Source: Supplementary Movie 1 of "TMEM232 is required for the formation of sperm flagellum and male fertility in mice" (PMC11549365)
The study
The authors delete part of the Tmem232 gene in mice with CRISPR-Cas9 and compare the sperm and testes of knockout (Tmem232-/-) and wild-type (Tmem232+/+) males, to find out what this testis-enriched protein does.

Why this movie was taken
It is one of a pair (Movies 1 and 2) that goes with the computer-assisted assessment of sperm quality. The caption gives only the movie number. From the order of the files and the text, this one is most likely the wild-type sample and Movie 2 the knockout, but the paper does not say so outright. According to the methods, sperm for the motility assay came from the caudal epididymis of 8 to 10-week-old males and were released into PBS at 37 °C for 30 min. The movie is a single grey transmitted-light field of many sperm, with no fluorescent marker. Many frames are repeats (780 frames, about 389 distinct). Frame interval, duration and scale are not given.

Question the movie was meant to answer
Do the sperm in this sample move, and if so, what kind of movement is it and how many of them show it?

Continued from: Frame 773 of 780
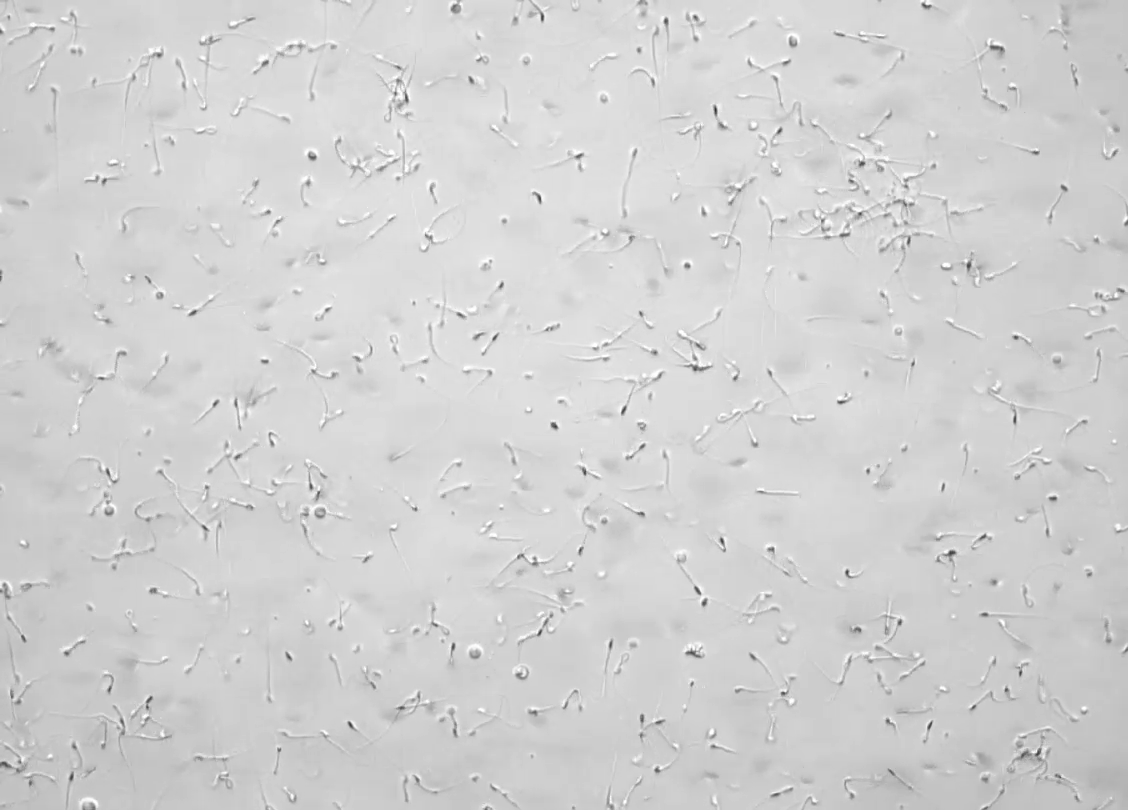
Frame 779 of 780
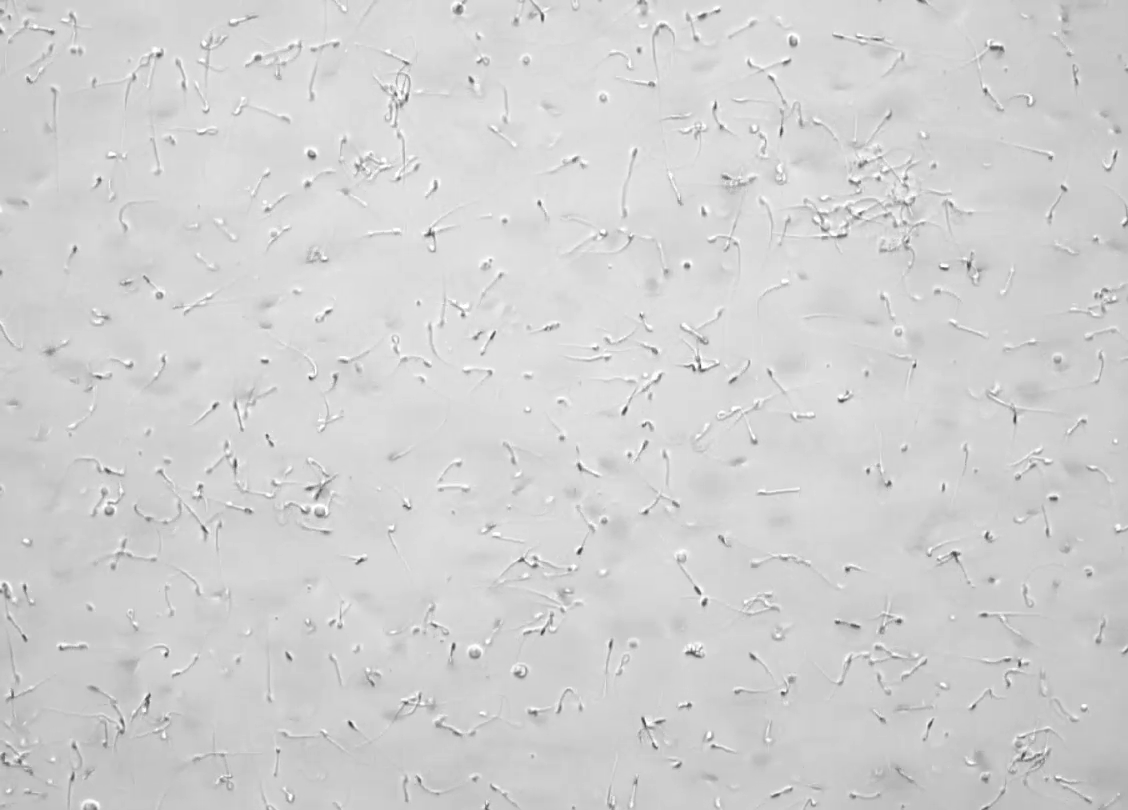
The sperm are still beating at the end, and with views this closely spaced, individual flagellar bends can be followed. Left of the long upright pair, a hooked cell opens its bend step by step into a nearly straight slant while staying near the same spot, as expected when an active axoneme unbends. Above the pair, a tail looped over its head opens into a slanted arm while the head stays fixed. A short sperm farther left lies nearly level, then swings steep about its head end, so its thrust is probably turned into rotation by attachment. The upright pair does not change, so flow is an unlikely cause.

Around the large round body low on the left, the trailing tail shortens and disappears and a dark knot re-forms above the body, showing that contacts are still being rearranged.

Most beating cells stay near their places over these few frames, as they have throughout when followed frame by frame. The sample is clearly motile, but only a few cells advance by as much as a visible sperm length, and slowly.

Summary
Mouse sperm swim when dynein motors, powered by ATP, slide the axoneme's microtubules and bend the tail; this mechanism is known from other work, and the movie shows only its mechanical output. Frame 1 shows dispersed cells and clumps. Followed frame by frame, most active sperm bend, swing or pivot near their places, and only a few advance about a visible sperm length over tens of frames. About two thirds of trackable features move, a share that hardly changes to the end, while several dozen sperm keep the same pose. Many active cells are visibly held: one swings about a small round body (frames 253-277), and tails of the star-shaped clump drag round bodies (frames 459-539). Holding is reversible: one sperm still at frame 319 moves again by 373. The star-shaped clump and large tangle last from frame 1 to 779 while their tails rearrange. The straight-tailed sperm and a long upright pair remain essentially unchanged, arguing against strong bulk flow. Frame interval and scale are unknown, so no speed or beat frequency can be given.

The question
The movie answers much of it. Many sperm move, but mostly without progress: over 40 to 70 frames the typical moving feature ends within about a sixth of a visible sperm length of its start, and straight, fast swimming is almost absent. The two-thirds figure counts heads and bends, includes round bodies and tangled cells, and is only a guide to the motile share. Movie 2 is the telling comparison: there about 7% of features move by the same measure, and many sperm look misshapen among abundant round bodies. This supports Movie 1 as wild type and Movie 2 as knockout, although recording settings may differ and neither is labelled. A separately published Tmem232 knockout, also using caudal sperm recovered in PBS, reports 82% motile but only 15% progressive sperm in wild type, against 8% and none in the knockout, with retained cytoplasm and loss of axonemal doublet 7 [PMC10296807]. High motility with little progress is thus what a wild-type sample can look like here. Circling and hyperactivation are not established.

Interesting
First, stillness can be temporary (frames 295-373), so a single view may undercount live, motile cells. I am fairly sure of the resumption, but not whether the cell paused or was pinned. Continuous high-speed tracking with a viability dye, on non-stick glass, would test this.

Second, contacts differ in stability: the star-shaped clump lasts throughout and most of the knot seen at frame 631 is still there at 779, whereas a gathering near the upright pair forms and splits within frames 669-717. Adhesion may depend on cell surface, debris or glass. I am confident of the difference, not its cause. Varying sperm density, coating and albumin, and staining dead cells, would separate these.

Third, bends that look fixed may change slowly or suddenly. The J-shaped sperm folds tighter over hundreds of frames, then opens into an arch (frames 511-533), and the hairpin by the central bundle tilts as a knot pulls on it (frames 605-631). Retained droplets, osmotic swelling, damage or sticking could hold such bends. I am sure of the changes, unsure of the cause. Because hairpin midpieces are common in the published knockout [PMC10296807], counting them in both genotypes, with osmolality changes and electron microscopy, would test this.

